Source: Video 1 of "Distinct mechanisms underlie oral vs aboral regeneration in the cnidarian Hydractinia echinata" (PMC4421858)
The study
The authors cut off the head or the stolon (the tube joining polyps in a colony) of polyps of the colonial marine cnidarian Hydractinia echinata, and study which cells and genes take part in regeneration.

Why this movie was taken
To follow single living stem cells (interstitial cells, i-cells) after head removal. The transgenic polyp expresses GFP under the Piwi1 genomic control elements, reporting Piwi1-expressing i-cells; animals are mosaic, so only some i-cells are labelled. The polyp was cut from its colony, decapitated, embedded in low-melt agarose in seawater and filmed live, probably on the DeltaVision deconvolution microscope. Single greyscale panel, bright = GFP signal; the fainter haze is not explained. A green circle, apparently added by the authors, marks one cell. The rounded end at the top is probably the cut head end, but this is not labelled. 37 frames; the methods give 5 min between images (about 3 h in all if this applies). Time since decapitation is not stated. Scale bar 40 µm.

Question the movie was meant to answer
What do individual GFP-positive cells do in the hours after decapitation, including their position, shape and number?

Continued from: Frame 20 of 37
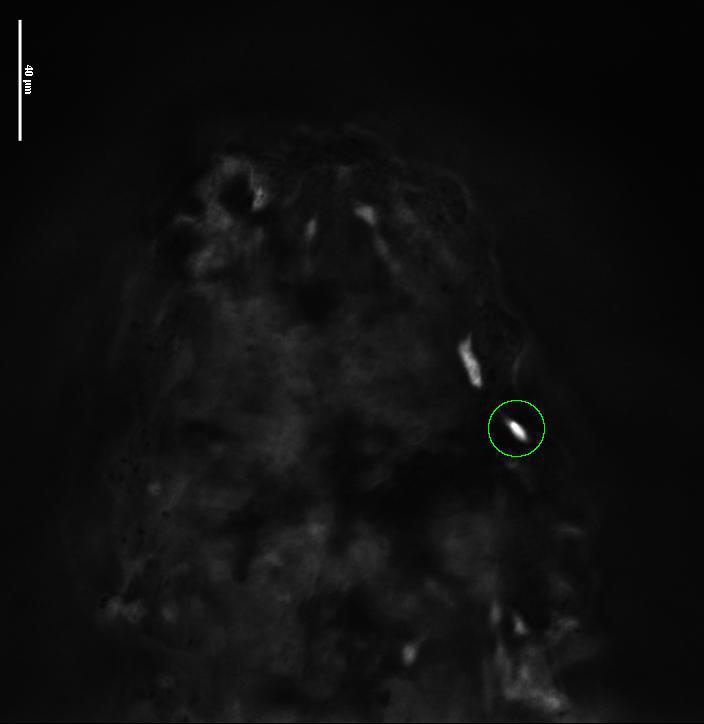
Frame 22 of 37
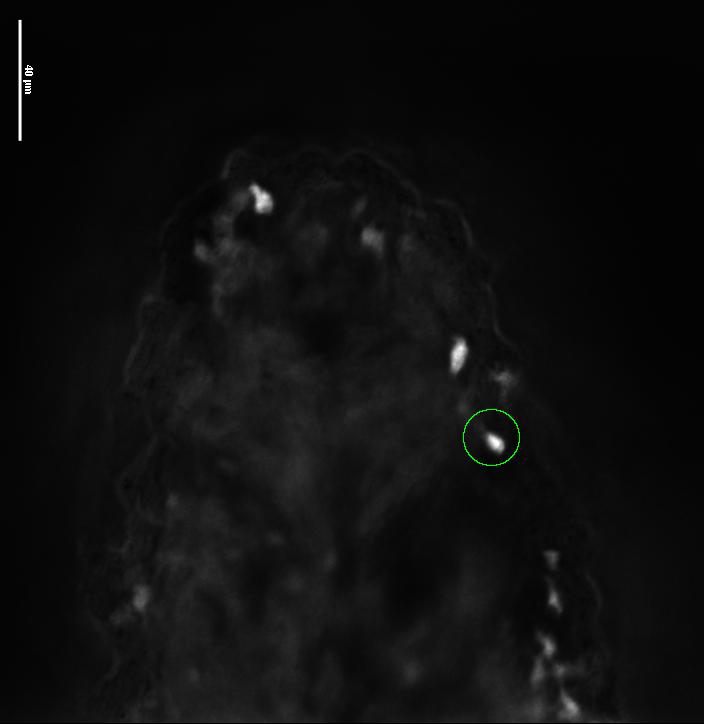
The process-bearing companion now moves headward while the circled i-cell falls behind it. First the stump stays nearly level, and the companion rises about 5 µm against 1–2 µm for the circled cell, which mostly shifts inward. The stump then contracts, its tip dropping about 6 µm, and the circled cell is carried baseward further than the companion, about 6 against 3 µm. Their gap widens from about 27 to 32 µm. The companion also ends about 10 µm closer to a labelled cell near the tip, so it is either crawling toward the wound or sitting on wall that shortens more. The circled cell ends only slightly nearer the tip, weak evidence for its own migration.

The circled cell keeps a faint process pointing headward and inward, with its bulk behind, so this polarity has persisted. The companion retracts from a 17 µm rod to a 12 µm oval.

A branched spot reappearing between them on the outer flank could be the lost upper cell, which would support the circled cell's identity. The row of cells lower down has probably entered focus; no division is visible.

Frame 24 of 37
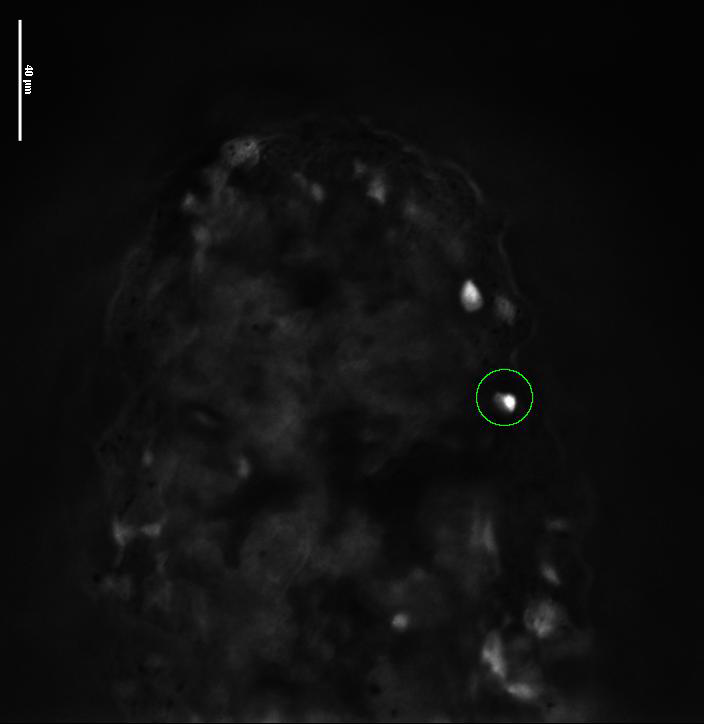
The stump refills: its upper body broadens by about 20 µm and its tip advances about 10 µm, mostly in the second step, which fits body-wall relaxation and gut fluid returning. The circled i-cell rises about 14 µm, but the companion rises about 19 µm, widening their gap from about 32 to 37 µm. The companion still stays about 47 µm from a labelled cell near the tip, so this interval does not show it crawling ahead. Labelled cells lower on the flank rise only about 8–11 µm, so uneven stretching of the wall explains most of the pattern. The circled cell's slight gain on the tip is again weak evidence for migration.

Its headward process has gone, leaving a compact body about 7 µm long with a dimmer lobe facing inward, perhaps a retracted or redirected protrusion. The companion becomes kite-shaped, then a headward-tapering teardrop. Neither divides.

The supposed upper cell now looks dim and granular and pulls about 9 µm farther from the circled cell, so my suggested identification gave only weak support for tracking.

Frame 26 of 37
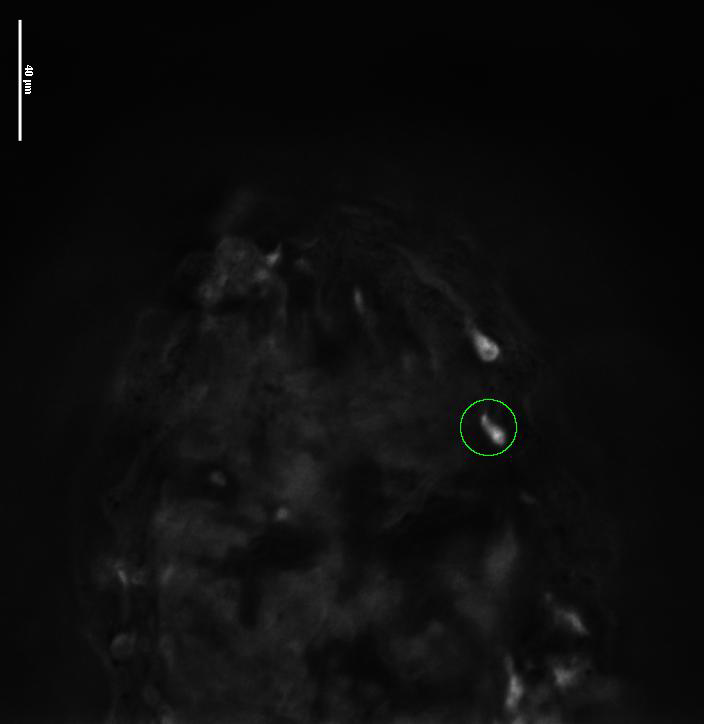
The stump contracts hard after a nearly still first step. Its tip drops about 25 µm and tissue near the wound is compressed, probably by shortening of the body-wall muscle. The circled i-cell resists this carriage: it falls only about 6 µm in the contraction, against about 14 µm for the companion, so their gap closes from about 36 to 28 µm. Compression could explain that alone, but labelled cells lower on the flank also drop further, roughly 9–14 µm if matched correctly. The wall below the i-cell should not lengthen in a uniform contraction, so this favours its headward movement, although local sliding or differences in depth remain possible.

The i-cell's inward-facing lobe first sharpens, then becomes a thin process pointing headward and inward, making the cell about 11 µm long. That supports a redirected protrusion over a lasting loss of polarity. The companion also tapers headward; its darker centre is perhaps a nucleus or vacuole. Neither divides.

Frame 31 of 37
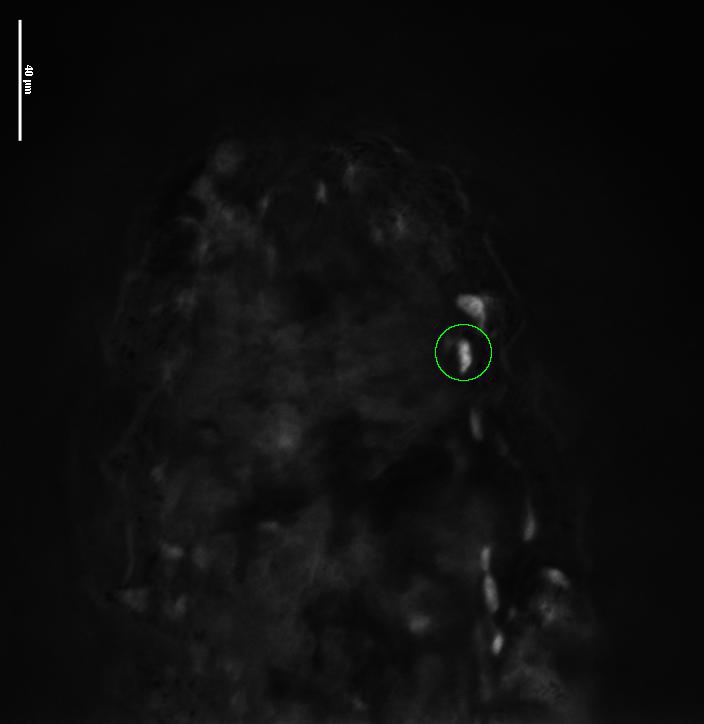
The circled i-cell gains on its companion by about 11 µm, and the gain survives re-extension, so active migration again gains support. The stump first extends and their spacing stays near 28–30 µm. In the contraction that follows, the tip drops about 15 µm and the companion about 9 µm, yet the circled cell holds its level. When the stump refills, it rises about 16 µm against 12 µm for the companion, leaving them about 16 µm apart. Simple elastic compression should have reversed.

The gain also holds against other references. Compared between similarly extended states within this interval, the circled cell ends about 8–10 µm nearer the tip and about 8 µm further headward over the deeper gut pattern, while the companion keeps nearly the same distance from the tip. However, a labelled cell lower on the flank, if matched correctly, moves almost in step with the circled cell, so lasting local wall shortening or sliding ahead of it remains possible.

The cell's headward process gives way to a bulky front with a basal taper, then an 11 µm axial rod, as if the body advanced into the process. The companion loses its headward taper. The axial file of labelled cells below probably entered focus; neither tracked cell divides.

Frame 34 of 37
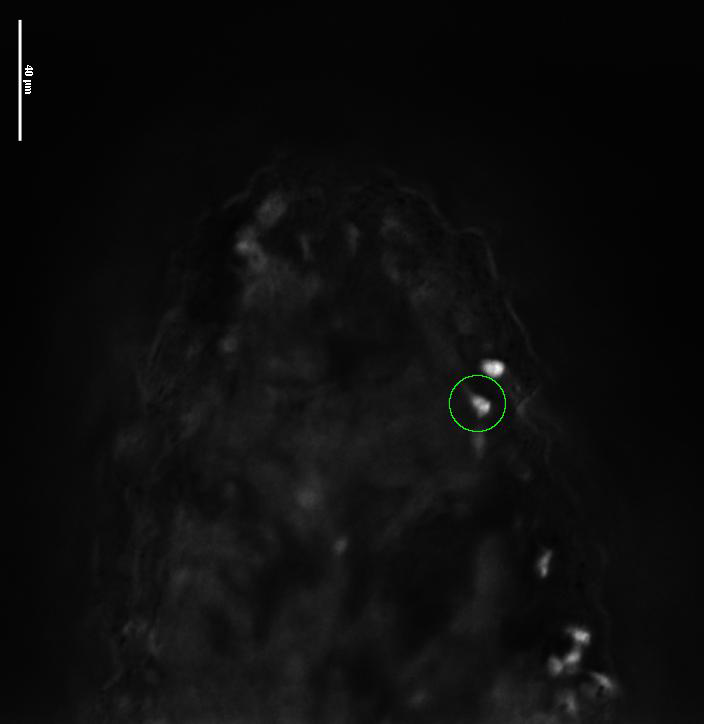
The stump contracts again, mostly in the last step, and the circled i-cell is carried about 16 µm baseward. Its companion falls about 20 µm, closing their gap from about 17 to 13 µm, the smallest yet. This does not need crawling as its cause: a labelled cell just below falls only about 6 µm, so its gap to the circled cell also shrinks, from about 23 to 12 µm. Compression of this stretch of wall explains much of the pattern. The lower cell blurs, however, so it may sit at another depth. The circled cell comes no nearer to tissue at the tip. This interval therefore adds no evidence for migration, although the cell keeps most of the ground gained earlier: it lies about 80 µm from the tip, against 190 µm at the start.

Its shape is more suggestive. The axial rod becomes a wedge with a broad front and basal taper, then a compact body with a thin process pointing headward and inward, as seen earlier, so protrusions keep recurring in that direction. The companion rounds into a compact oval. Neither divides, and the axial file below fades, probably out of focus.

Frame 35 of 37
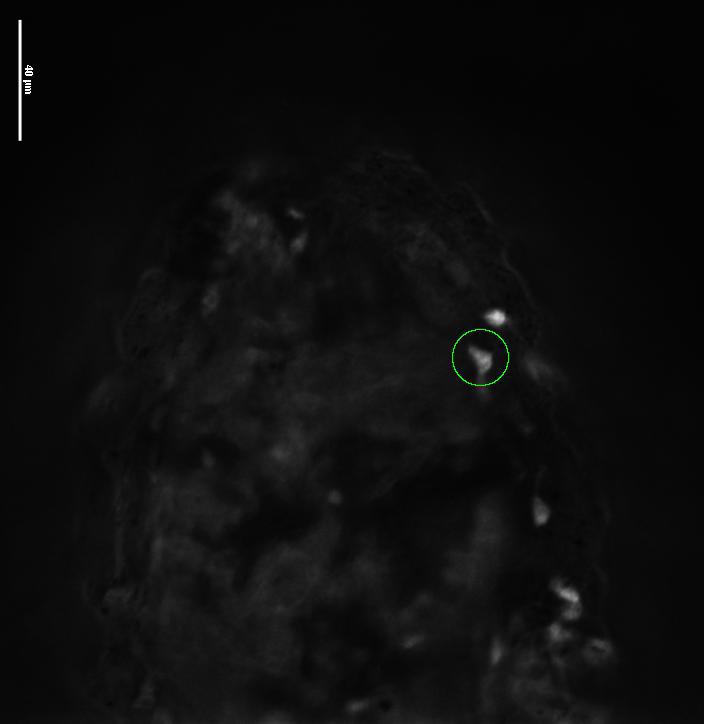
The stump refills, probably as body-wall muscle relaxes and gut fluid returns: the upper body widens by roughly 15 µm and the wound edge on the circled cell's side rises about 9 µm, although the highest visible edge stays almost level. The companion, the blurred cell below and the labelled cell lower on the flank all rise about 17 µm, but the circled i-cell rises only about 15 µm. Its gap to the companion reopens from about 13 to 15 µm, so part of the previous approach was reversible. The companion and the lower flank cell stay about 66 µm apart, so simple stretching of that segment does not explain the small lag. It may reflect cell reshaping or local slippage, and gives no evidence of headward crawling here.

The circled cell's thin process becomes a broader lobe, still pointing headward and inward, while its base tapers. Cytoplasm may be filling the process, although rotation is possible. The lower flank cell becomes a teardrop with a faint headward process, so this polarity is not unique to the circled cell. Neither the circled cell nor its companion divides.

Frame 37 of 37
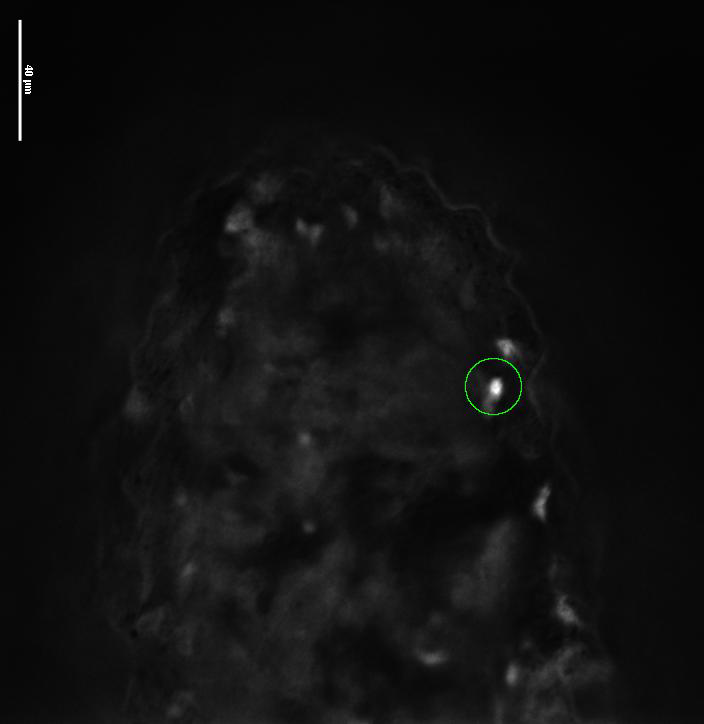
The stump makes one last local contraction, then stays almost still. The body narrows and its flank wrinkles, as expected when body-wall muscle shortens. The tip stays nearly level while the circled i-cell and companion drop about 9 and 10 µm and the lower flank cell rises about 3 µm, shortening the wall between the companion and the flank cell from about 66 to 53 µm. The gap to the companion changes only from about 15 to 14 µm, so this interval shows carriage, not crawling.

The circled cell loses its headward lobe, leaving a compact front and a dim basal tail; rotation could contribute. Neither it nor its companion divides, and the labelled cells near the tip probably entered focus.

Over the whole movie, the circled cell's distance from the tip falls from about 190 to 80 µm, while the deeper gut pattern ends only about 7 µm from where it began. Carriage by the stump therefore cannot easily explain the cumulative gain, which supports headward migration, provided tracking held when the upper cell disappeared.

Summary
The decapitated polyp combines two motions: rapid deformation of the whole stump and slower displacement of individual Piwi1-reporter i-cells. The stump repeatedly shortens and refills, probably as epitheliomuscular cells work against gut fluid. Its tip drops about 17–25 µm in the strongest contractions (frames 12, 18 and 26; about 55, 85 and 125 min if images are 5 min apart).

Beneath this back-and-forth, the circled cell's distance from the visible tip falls from about 190 µm at frame 1 to 155 at frame 8, 130 at frame 16, 93 at frame 24 and 73 at frame 31, then stands at 80 at frame 37 (about 0, 35, 75, 115, 150 and 180 min). The deeper gut pattern is nearly stationary by comparison: in extended frames it lies within about 9 µm of its starting position, while the circled cell moves past it by about 58 µm at frame 16, 85 at frame 20 and 110 from frame 30 on. Carriage by the stump therefore cannot easily explain the gain. The cell alternates between compact and tapered forms, often pointing headward, as expected of crawling with repeated protrusion and retraction.

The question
The movie answers the question partly. It supports headward migration of the circled i-cell, about 110 µm in roughly 3 h, at close to 0.9 µm per minute until frame 20. Up to frame 18 the upper labelled cell serves as a landmark, their gap falling from about 76 to 15 µm. Headward processes appear in frames 11, 14, 17, 21 and 26. The main weakness is identity between frames 18 and 20. The cell's brightness and inward tilt, and a smudge left where the upper cell sat, agree with the authors' circle but do not prove it. No division of the tracked cells is visible. Changes in cell number cannot be judged, because cells enter and leave focus and labelling is mosaic. The movie has no uncut control and does not show what the cells become. From other work, mitotic cells migrate from the lower body to form the blastema during head regeneration (PMC6067865), which this cell's path fits.

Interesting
1. Labelled cells differ in motility. By frame 16 the circled cell gains about 60 µm on the tip but the upper cell only about 12 µm. From frames 16 to 24 the companion gains about 55 µm. Motile i-cells may coexist with settled cells or GFP-retaining progeny. Confidence is moderate; 3D tracking followed by Piwi1 and differentiation staining could test it.

2. Migration looks stepwise. Against the gut pattern, the circled cell gains about 90 µm by frame 21 and pauses until frame 25, becoming compact. It then gains about 20 µm more by frame 30, after extending a new process, and makes no further progress. The companion also stops gaining on the tip after frame 24. Cells may stop short of the wound, or merely pause between steps. Confidence is low to moderate; longer tracking with epithelial landmarks in anaesthetized polyps would help.

3. The circled cell sometimes keeps ground it gains as the wall contracts (frames 26–31). Contraction could help i-cells squeeze between epithelial cells, like a ratchet, though wall sliding could mimic this. This is speculative; compare migration speed with and without muscle relaxants, checking that they do not directly affect i-cells.

